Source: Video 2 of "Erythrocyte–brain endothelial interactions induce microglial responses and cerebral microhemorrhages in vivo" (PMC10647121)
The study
The authors treat mouse red blood cells (RBC) with the oxidative stressor t-BHP or with PBS as control, label them, inject them intravenously into adult male Tie2-GFP mice, and study how they interact with the brain endothelium, using live two-photon imaging and post-mortem histology.

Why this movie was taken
It is a control recording, with PBS-treated RBC, made 24 h after injection at the same capillary filmed at 1 h in Video 1. The mouse is under isoflurane and is imaged through a cranial window over the somatosensory cortex (920 nm excitation). Green is GFP in endothelial cells (vessel walls); red is PKH26 on the injected RBC only, so the mouse's own RBC are not labelled. Single panel, 80 frames. High-resolution single-RBC recordings were acquired at 32 frames/s for 3–5 min; whether this file keeps every frame is not stated. No clock or scale bar is printed.

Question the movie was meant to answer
How do control labelled RBC behave inside brain capillaries 24 h after injection; does each one move or stay in place, and does this change over time?

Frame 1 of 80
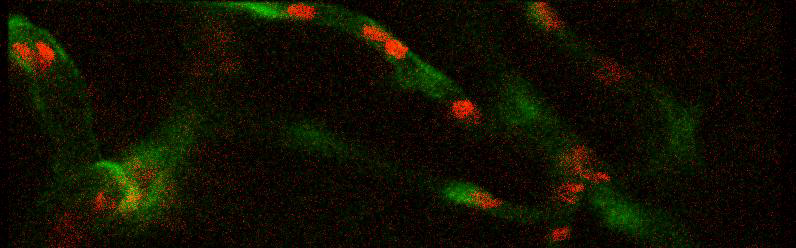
This is the capillary bed of living mouse cortex, where tubes of single endothelial cells, marked by Tie2-driven GFP, carry red cells to neurons. Brain capillaries are about as narrow as a red cell or narrower, so the cells normally deform and pass in single file, often near 1 mm/s, giving up oxygen through the thin wall. PKH26 sits in the membrane lipid of the injected, PBS-treated cells only; the host's red cells fill the dark stretches of lumen unseen. The comparison is with t-BHP: oxidised red cells can stiffen and expose phosphatidylserine, which favours adhesion to endothelium. This control asks whether handled but unoxidised cells keep flowing or lodge.

At 24 h, labelled cells are still present in this microvasculature. Along the curved upper capillary they lie singly and as a close pair, aligned with the vessel and apparently within the lumen; others sit in neighbouring branches, including a loose group near the lower-right vessel. Their compact outlines could mean arrest, since a fast cell would tend to smear or break up during the scan, but slow flow would look similar. The patchier, comb-like signal in the lower-left vessel may come from moving or out-of-focus cells. One frame cannot separate stalled cells from passing ones; persistence at the same wall site will.

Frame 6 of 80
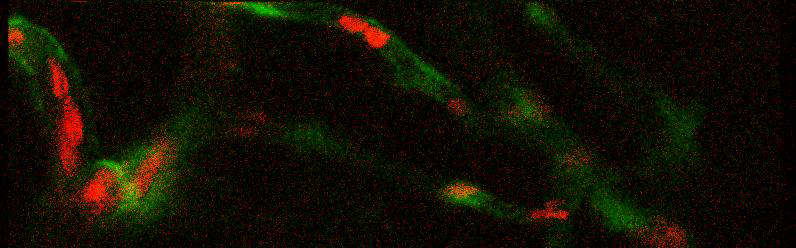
The PBS-treated cells are flowing: at 24 h they still circulate through these capillaries like ordinary red cells, and the direction can be read. In the upper capillary, a cell that starts near the lower end advances toward the upper-left end in four steps of about two cell lengths per frame, and others enter behind it, so no labelled cell holds one wall site there. This corrects the earlier hint that compact outlines might mean arrest. In the lower-middle capillary, cells leave the junction at the right and run leftward past the bright endothelial GFP patch in similar or longer steps. The gaps between labelled cells need not be empty plasma, since unlabelled host cells share the stream.

In the left-hand vessel, long labelled profiles appear, vanish and return, probably cells drawn out by flow, smeared by the scan, or following one another closely. Beside the endothelial arc, a labelled profile sits at nearly the same place in the last three frames but changes shape. It could be one cell slowing at the bend or successive cells passing; adhesion would require longer persistence.

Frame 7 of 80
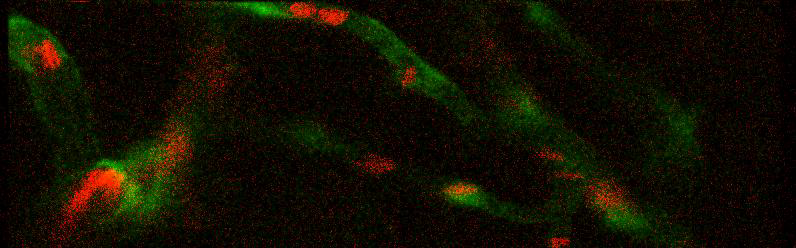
The labelled cells keep flowing as columns. In the upper capillary, a close pair and a trailing single cell have both moved by about the same distance toward the upper-left end with their spacing roughly kept, as expected of one single-file stream. The trailing cell now lies at the bulge on the capillary's bend.

In the left-hand vessel the long labelled train has gone, leaving a short profile near the upper bend. Under the endothelial arc, the compact profile has become a curved one that follows the wall, so a cell is bending through the turn or a new one has arrived; nothing here requires adhesion.

In the lower-middle capillary, a PKH26 signal overlies the bright endothelial GFP patch in both frames and could pass for a stalled cell or for label taken up by endothelium. Replacement explains it better: a cell now lies about one long step further left, while the one that waited at the junction is no longer there. The leader has left the patch and its follower, spaced by about one step, has probably taken its place.

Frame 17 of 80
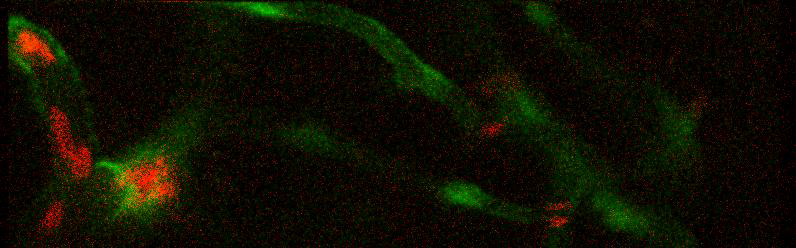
The PBS-treated cells keep flowing, and one now completes the lower-middle capillary. It leaves the junction, overlaps the bright endothelial GFP patch for a single frame, passes the far patch and reaches the wide vessel above the arc in five nearly equal steps. The GFP patch therefore neither holds cells nor takes up their label, and this capillary probably drains into that vessel.

In the upper capillary, cells advance toward the upper-left end and then thin out until only one lies near the lower end. The tube keeps its shape, so a run of unlabelled host cells is the simplest explanation; plasma gaps or paused flow would look the same. At the bulge, one cell present at the start has no counterpart in the next frame, and a second is lost from a pair later. They may have left through a side branch or dropped out of focus.

A cell also moves from the junction into the right-hand branch in short steps. The site beneath the endothelial arc clears and refills, so nothing there shows lasting adhesion. The broad, speckled PKH26 signal now beside the arc is probably several cells, or cells passing through another depth.

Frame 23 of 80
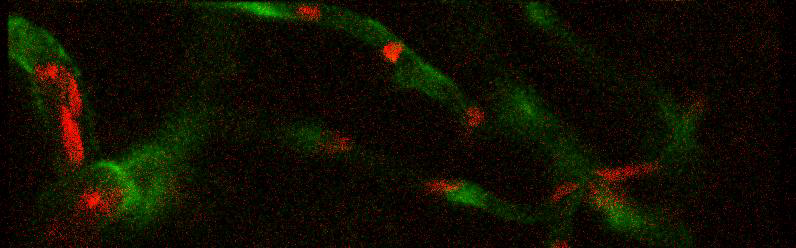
Single-file flow resumes in the upper capillary as PBS-treated cells again travel up it toward the upper-left end. After a frame without clear label, one enters from the lower end and advances in four similar steps, a second follows at roughly constant spacing, and a third appears behind. Regular steps favour one moving column over chance replacement, and the brief gap was probably a stretch of unlabelled host cells.

The lower-middle capillary behaves likewise: a cell leaves the junction region, crosses the bright endothelial GFP patch and continues leftward, with another behind it. The junction probably supplies both branches. Cells in the upper capillary advance about two cell lengths per frame. If the file keeps all 32 frames/s and a cell spans about 6 to 7 µm, that is very roughly 0.4 mm/s, within the range of zero to about 1 mm/s reported for the smallest vessels (PMC6610068).

In the left-hand vessel, elongated profiles overlap or lie side by side, suggesting a wider lumen. Label beneath the arc keeps changing shape and position, so no lasting adhesion is evident.

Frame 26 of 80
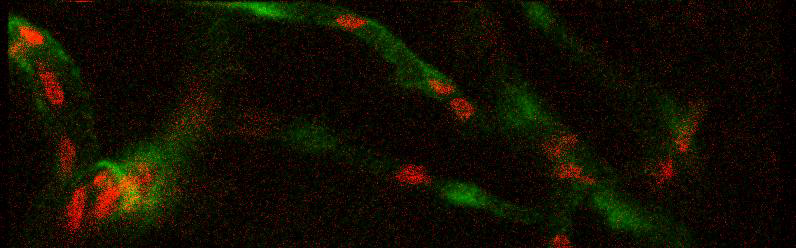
The PBS-treated cells keep streaming, and single-file motion is now traceable in two capillaries. In the upper one, cells advance together toward the upper-left end while new ones enter behind. Their steps shorten by roughly a quarter over the interval, so flow probably eased a little, as capillary flow often fluctuates, but nothing stalled.

In the lower-middle capillary, a cell approaches the bright GFP patch, overlaps it and moves on leftward at a similar pace, confirming transit rather than endothelial uptake. Label then appears faintly beyond the far GFP patch, toward the vessel beside the arc, so this capillary probably dips out of focus and drains there.

Such convergence could explain the heavy traffic in the left-hand vessel, where a long labelled train forms and gives way to separate cells. It may be a small collecting venule, though flow direction there is unresolved. Several profiles now crowd beneath the arc, but none keeps its shape and place, so lasting adhesion remains unsupported.

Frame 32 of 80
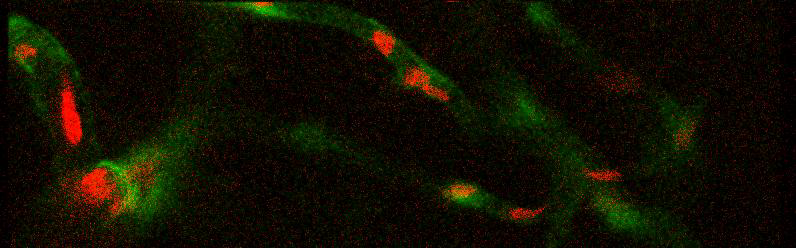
The PBS-treated cells stay in transit, and the drainage route guessed earlier gains support. In the lower-middle capillary, one cell runs leftward to the far GFP patch in steady steps, roughly a third longer than those in the upper capillary. Diffuse label then shows in the wider vessel leading down to the arc, about one further step along. After a gap, two cells leave the junction in succession, one curved as it rounds the turn and the leader now crossing the near GFP patch. The junction itself is fed from the vessel below, while in the right-hand branch a cell moves away from it in short steps, so that branch is a third outlet.

In the upper capillary, cells keep advancing toward the upper-left end. At the bulge on its bend, one small profile seems to lag for a frame, then disappears; it may have entered a side branch or left focus.

The left-hand vessel's bright, long profile is probably cells packed or overlapping; its flow direction remains unresolved. The space beneath the arc nearly clears, then refills, so successive cells pass there without lasting adhesion.

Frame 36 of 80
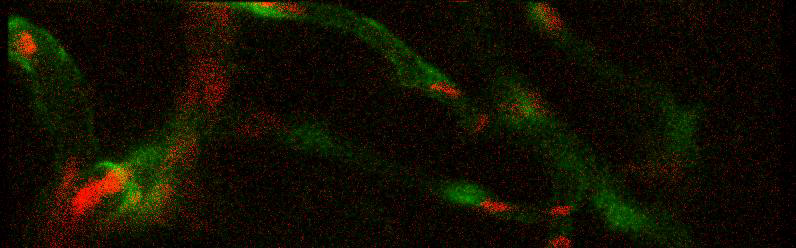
The labelled cells keep flowing at different speeds in different capillaries. In the lower-middle one, the two successive cells cross both GFP patches, and each then appears dimly beyond the far patch toward the wider vessel. This strengthens the proposed drainage route. Label near their source junction recurs before another cell enters, so the junction may pause cells briefly or pass successive ones into different branches.

In the upper-right capillary, a cell can now be followed toward the upper left, advancing about half as far per frame as cells in the upper capillary. Neighbouring branches commonly differ in resistance and driving pressure, so this slowness need not reflect adhesion.

In the upper capillary, a trailing cell bends at the bulge and probably rejoins the column; faint label there then clears, leaving a side branch unproven. Diffuse clumps now extend down the wide vessel toward the arc, probably cells in a deeper or shallower collecting stream. The left-hand vessel alternately fills and clears, and label beneath the arc shrinks, then re-forms as an elongated, shifting profile, again favouring passage over lodging.

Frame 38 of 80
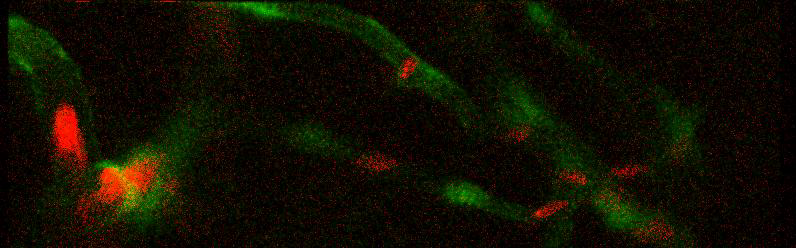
The PBS-treated cells keep flowing, and collection toward the endothelial arc is now clearer. Diffuse label in the wide vessel moves down toward the arc and the upper stretch clears, while the bright clump beneath the arc shifts outward to its lower-left and then disappears. Newcomers replace it on both sides of the bright GFP wall, so this is turnover rather than adhesion. In the left-hand vessel, two profiles near the upper bend give way to one larger, possibly merged profile lower down. Flow there is probably also downward, making the arc a likely convergence, perhaps venular.

In the lower-middle capillary, one cell crosses the near GFP patch in two even steps. The cell ahead of the next entrant does not follow it; label appears above the junction instead, suggesting that the junction divides cells between branches.

In the upper capillary, a cell reaches the bulge but does not reappear downstream, while the follower probably now lies there, crosswise. This revives the side-branch idea, although defocus remains possible.

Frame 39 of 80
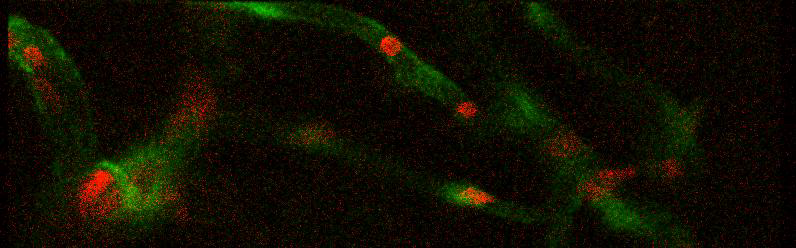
The PBS-treated cells keep moving, but the cell count at the upper capillary's bulge still does not balance. The crosswise cell there has rejoined the column: a rounder profile lies a short step further toward the upper-left end, while another cell enters behind. The short step suggests that cells slow and reorient where the lumen widens, rather than sticking. Its missing predecessor has not reappeared downstream, so a side branch leaving the focal plane remains possible.

In the lower-middle capillary, two cells advance by nearly equal steps with their spacing kept. The leader reaches the far GFP patch as the follower travels from the junction to the near one, as expected in one single-file stream. In the right-hand branch, a cell has moved further from the junction while another elongated profile starts along the same route, so the junction supplies this branch too.

The left-hand vessel's large profile has left its place, and a bright one now lies beneath the arc with new cells at the upper bend, supporting downward flow. Label on the arc's other side has largely cleared while a diffuse clump appears upstream in the wide vessel, again turnover without lasting adhesion.

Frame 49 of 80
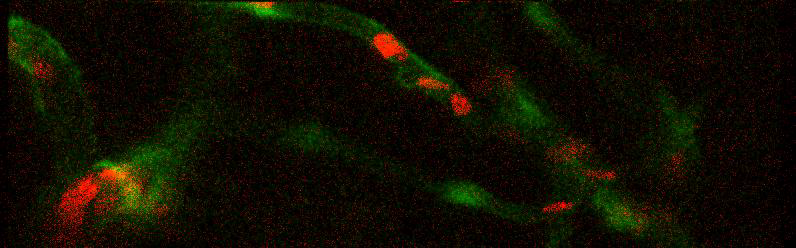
The PBS-treated cells are still all in transit, and flow down the left-hand vessel is now better supported: twice, a compact cell there steps down toward the arc in consecutive frames, with label above it advancing or newly arriving. Beneath the arc, profiles form, fade and re-form as an elongated one, so convergence with continual turnover remains the best reading.

The junction now seems to send label unevenly. In the lower-middle capillary, two cells pass the GFP patches in order and drain away. No labelled cell then appears along most of its length until a flattened one reaches its entrance. Meanwhile, long, thin label extends from the junction toward the foot of the upper capillary, which then fills with three cells. This suggests that the junction feeds both branches, although the thin streak could be stretched cells, a close file or scan smear. Unlabelled host cells may fill the quiet branch.

The middle cell in the upper capillary lies elongated beside the bulge. It may be slowing there, but one frame cannot show arrest.

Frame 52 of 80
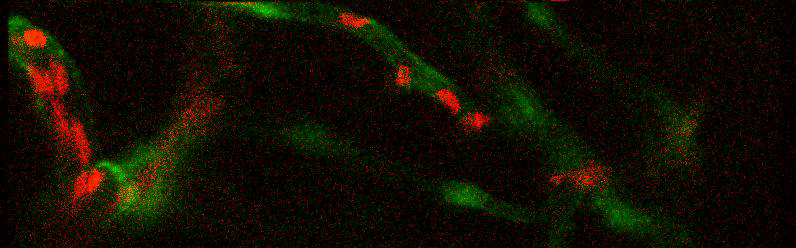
The PBS-treated cells keep moving, and the front of label filling the left-hand vessel makes downward flow there the firm reading. Cells appear at its upper bend, a large profile follows halfway down, and the train then reaches the arc, where a bright cell now lies about one step beyond that profile's earlier place. Two profiles lie side by side, so the lumen admits more than single file, as in a small venule. Diffuse label also extends down the wide vessel, supporting convergence; the earlier profile beneath the arc has been replaced.

At the upper capillary's bulge, the elongated cell and its follower become one large profile that reaches into the bulge, and only one cell then continues onward. The two may have travelled overlapped, or one may have left through a side branch or out of focus; none stays there, and four cells now form the column.

The flattened cell at the lower-middle capillary's entrance lingers one more frame, then disappears while that branch stays free of visible label and others appear above the junction. It probably turned elsewhere, so labelled cells seem to favour the upper route for now.

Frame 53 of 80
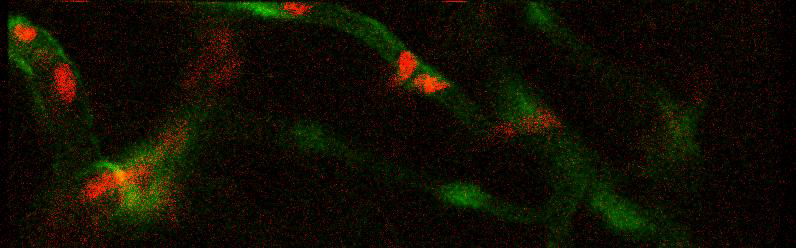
The PBS-treated cells are still moving, and the label gathered at the junction now separates into two streams. Its thin part reaches the foot of the upper capillary, while the broader, more diffuse part moves along the vessel that runs diagonally past the junction toward the upper left. That vessel probably crosses at another depth, so not all label here is shared between the branches. The lower-middle branch stays free of visible label.

In the upper capillary, the leader and the two trailing cells each advance by about the same distance, and the trailing pair keeps its spacing. The cell at the bulge has no clear counterpart downstream, and faint label trails from the profile now there. It may be lagging and overlapped by the next cell, or it may have left focus or entered a side branch.

The left-hand vessel's long train largely clears in one frame, leaving one large profile above, probably a follower. The train either moved faster than the capillary columns or left focus. Beneath the arc, the compact cell gives way to an elongated profile continuous with label from the wide vessel, supporting convergence with turnover rather than adhesion.

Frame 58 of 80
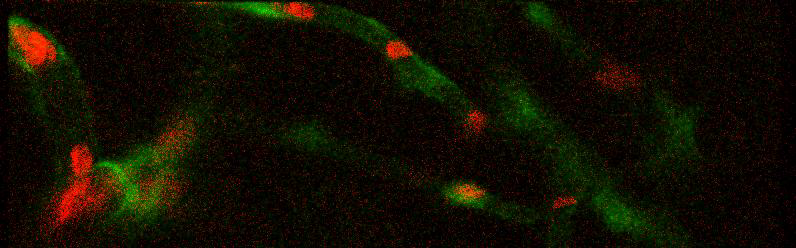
The lower-middle capillary is receiving labelled cells again, so its quiet spell was neither a blockage nor a lasting diversion of flow. Flattened label holds near its entrance for about three frames, as one pausing cell or successive ones; then a cell enters and crosses to the near GFP patch, with another now behind it. Others appear above the junction, so it still feeds both routes.

In the upper capillary, the PBS-treated cells advance past the bulge in similar steps, so not every cell slows or is lost there. The slow upper-right capillary shows where its cells come from: diffuse label leaves the GFP-bright turn at the end of the right-hand branch and creeps toward the upper left at a little under half the upper capillary's pace. The right-hand branch therefore probably continues into it.

Beneath the arc, a compact profile stays near one place for three frames, then clears, exposing the endothelial wall. A brief pause or successive arrivals would fit; stable adhesion would not. Elongated label extends past the arc toward the lower left, probably the shared outflow.

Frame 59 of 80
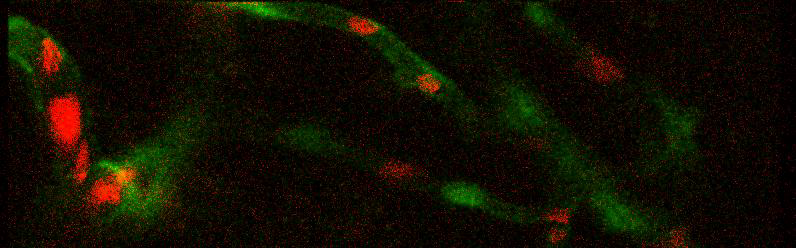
The PBS-treated cells keep draining toward the arc from both sides. In the left-hand vessel, the large profile at the upper bend has probably moved halfway down, with a newcomer behind it. The elongated label that extended past the arc toward the lower left has cleared, as expected for outflow. Diffuse label in the wide vessel also clears as compact profiles appear beneath the arc, one overlapping the GFP wall. They probably arrived from there, and that overlap alone does not show attachment. A slender profile remains near the arc's left side, where a broader one lay; it could be a lagging cell or a successor.

In the lower-middle capillary, the leading cell leaves the near GFP patch in one ordinary step. The cell expected to follow has not entered; two profiles now sit at the junction, so cells may be queueing briefly or arriving from below. The upper capillary's column advances toward the upper left, while label in the upper-right capillary moves only a fraction as far, consistent with its slower flow.

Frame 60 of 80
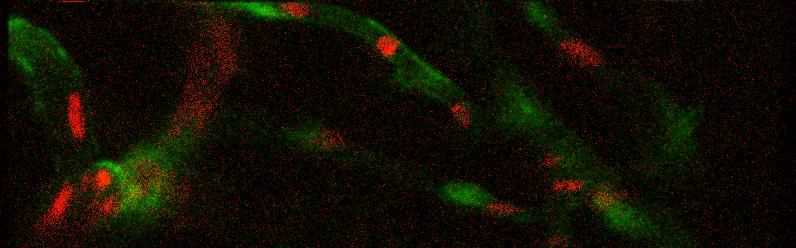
The PBS-treated cells renew the stream on both sides of the arc. In the left-hand vessel, the cell at the upper bend has probably moved down to mid-vessel, drawn out along the flow. The large profile and the slender one near the arc are gone, so the slender cell was not held there. One elongated profile now points away toward the lower left, along the proposed outflow; which cell it was cannot be told. Diffuse label refills the wide vessel down to the arc, and a smaller compact profile under the GFP wall replaces the earlier pair, again turnover without lasting adhesion.

In the lower-middle capillary, a cell has now entered from the junction while the leader reaches the far GFP patch, so any queueing was brief. Other cells appear above the junction, and the upper capillary's column advances with a newcomer at its foot, so both branches are being fed together. The upper-right cell moves roughly half as far, still slow but not stuck.

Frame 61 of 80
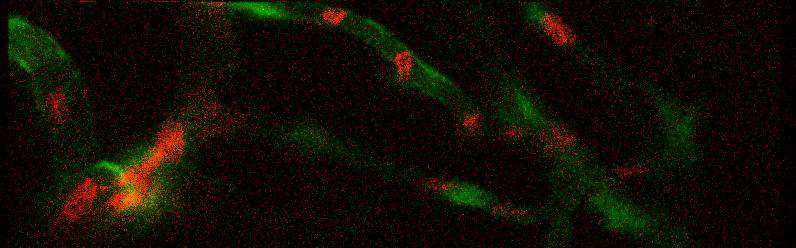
The PBS-treated cells in the wide vessel have advanced as a group to the arc. The upstream stretch they filled is now nearly clear, while a bright, continuous train reaches the endothelial wall. The label sharpens as it arrives, so this stream probably rises or dips into the imaging plane here. Overlap with GFP at the wall therefore need not mean contact. The compact profile under the arc and the elongated one in the outflow have been replaced by a broader profile at the lower left, again turnover rather than adhesion. The left-hand vessel's elongated cell has moved on, perhaps into that profile, with a fainter one behind.

In the upper and lower-middle capillaries, cells advance by similar steps and newcomers enter both. The lower-middle leader has left the far GFP patch, and faint label lies near the wide vessel, consistent with drainage there. The upper-right cell again moves about half as far. A thin profile now lies in the right-hand branch just beyond the junction, probably the next cell sent along this slower route.

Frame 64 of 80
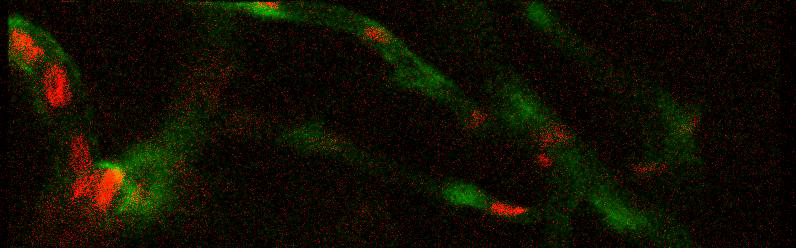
The junction also feeds the right-hand branch: the thin PKH26 profile there moves away from the junction, first in one longer step and then in short ones, toward the GFP-bright turn, with a successor behind it. The later steps are about as short as those of the upper-right cell, which leaves view, as expected if this branch continues into that slow capillary. Another cell rises from the vessel below and turns into the lower-middle branch, elongating as it enters; two cells ahead pass the GFP patches in order.

In the upper capillary, cells keep moving toward the upper-left end. One takes a shorter step at the bulge, then continues; another at the foot has no clear counterpart next frame, perhaps through defocus.

Label beneath the arc is bright and compact, disperses, then re-forms after diffuse label arrives down the wide vessel. The left-hand vessel also delivers a downward file, so successive PBS-treated cells explain this recurrence better than adhesion.

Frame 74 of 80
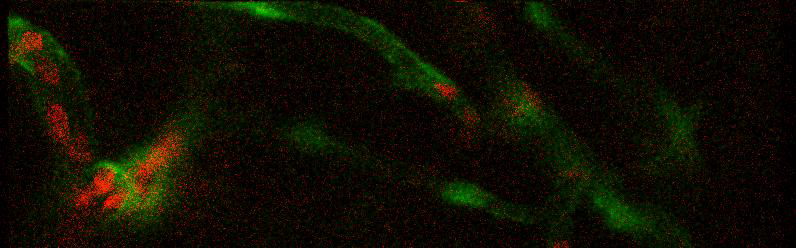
The PBS-treated cells keep flowing, while the labelled traffic shifts between branches. In the lower-middle capillary, two cells cross both GFP patches in long, regular steps, the second dimmer and probably deeper or shallower. That branch then shows no clear label, although cells still gather at the junction. Diffuse label steps from the lower-right vessel up the diagonal past the junction, so another stream, probably at a different depth, runs toward the upper left.

In the upper capillary, cells pass the bulge and travel on toward the upper-left end; by the current frame others occupy its lower part. In the right-hand branch, a cell creeps to the GFP-bright turn and fades from view. This one cannot be followed further, but earlier label passed from the turn into the slow upper-right capillary, so it has probably only left focus.

Two abreast cells in the left-hand vessel clear within one frame, then narrow files replace them, consistent with faster flow in a wider collecting vessel. As new label arrives from the wide vessel, profiles beneath the arc separate and regroup, showing turnover rather than lasting adhesion.

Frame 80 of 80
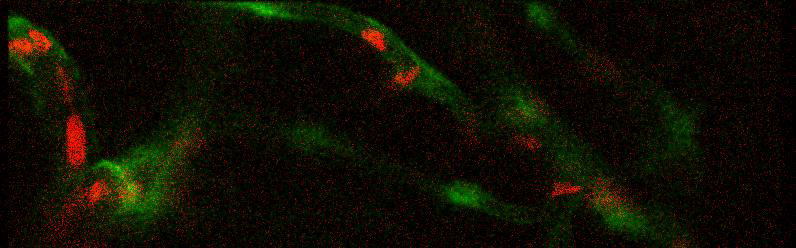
The PBS-treated cells are still in transit at the end, and the proposed drainage route is again nearly complete. One cell elongates as it leaves the junction, crosses the near GFP patch, then the far one, and advances dimly until label appears in the wide vessel one similar step later. Farther up that vessel, a diffuse clump moves down to the arc in even steps. The crowd beneath the arc forms, disperses, re-forms and finally thins as downward files arrive from the left-hand vessel.

Diffuse label in the lower-right vessel twice steps toward the junction, supporting a separate upper-left-going stream at another depth.

In the upper capillary, cells keep entering and passing the bulge, but one that turns crosswise there moves to its lower edge, dims and is gone in the next frame. No follower was near enough to hide it, so a side branch leaving focus is now the likelier reading. A second such loss could be overlap with a follower.

Across the movie, no labelled cell shows lasting arrest. At 24 h these control cells behave as circulating red cells, with only brief slowing; this field cannot exclude rare lodging elsewhere.

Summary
Endothelial tubes, marked by Tie2-GFP, carry PKH26-labelled control red cells among unlabelled host cells. The file prints no clock, so times are frame numbers; 80 frames would span about 2.5 s if all 32 frames/s were kept. A junction receives cells from the vessel below and feeds the upper, lower-middle and right-hand capillaries. In the upper capillary, cells file toward the upper-left end from the first frames, about two cell lengths per frame. In the lower-middle one, steps are about a quarter longer; cells pass two GFP patches and probably drain into a wide vessel leading to the endothelial arc (whole transits in frames 11–16, 39–44 and 75–80). The right-hand branch carries cells away from the junction, round a GFP-bright turn and on into the slow upper-right capillary (frames 23–36, 50–62). The left-hand vessel, probably a small venule, also carries cells down to the arc. A diffuse stream, probably at another depth, runs past the junction toward the upper left. Labelled traffic varied: the upper capillary nearly emptied by frame 17, then refilled, and the lower-middle branch lacked label beyond its entrance in frames 45–56. The vessels kept their shape, and cells paused at most briefly.

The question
Control red cells still circulate 24 h after injection, and those that can be followed move through the capillaries rather than staying in place. The movie answers this clearly for the in-focus capillaries, where no site kept bright label for more than five frames. It answers less directly for the crowded arc, where cells cannot be identified singly; label is nearly always present there, but its pattern is not carried over from one frame to the next, which argues against lasting adhesion. Typical steps in the upper capillary are alike in both halves of the movie, so there is no trend toward arrest. The companion control movie of the same capillary at 1 h differs: one labelled cell stays in the right-hand arm beside the junction for frames 1–60 and another at the lower-middle entrance for about the first 42, then both leave. Control cells can thus stall for a while, and none is held at those sites in this 24 h clip. In the t-BHP movies of another field, cells stay in place for all 80 frames at 4 h, and cells are also held throughout at 24 h. One short recording cannot exclude rare lodging elsewhere, or show that the change from 1 h is more than chance.

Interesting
1. The junction distributes labelled cells unevenly: the lower-middle branch lacks them in frames 45–56 while the upper one fills. Red cells are known to partition unevenly at diverging branches (PMC5114676), but shifting resistance or chance arrival of labelled cells could also explain this. Flattened cells also linger for about three frames at the lower-middle entrance (frames 48–50, 54–56), where a cell was held at 1 h. I am fairly sure of the pattern, not the cause. A fluorescent plasma dye would reveal host cells as shadows, allowing total flux to be counted in each branch.

2. Cells sometimes slow, turn or vanish at the upper capillary's bulge. Several have no counterpart downstream (frames 7–8, 11–12, 30–31, 37–38, 76–77), whereas one rejoins the column (33–34). An out-of-focus side branch is the likeliest cause, with moderate confidence; a protruding endothelial nucleus could explain the slowing but not the losses. A z-stack with a plasma dye and nuclear label would decide.

3. Cells in the upper-right capillary take a little under half the upper capillary's steps, and those in the right-hand branch about two-thirds, slowing at its turn. Differences in resistance, pressure or pericyte tone could contribute. The slower apparent motion is fairly secure, though tilt through depth could exaggerate it. Volumetric velocity and diameter measurements, with pericyte labelling, would test this.

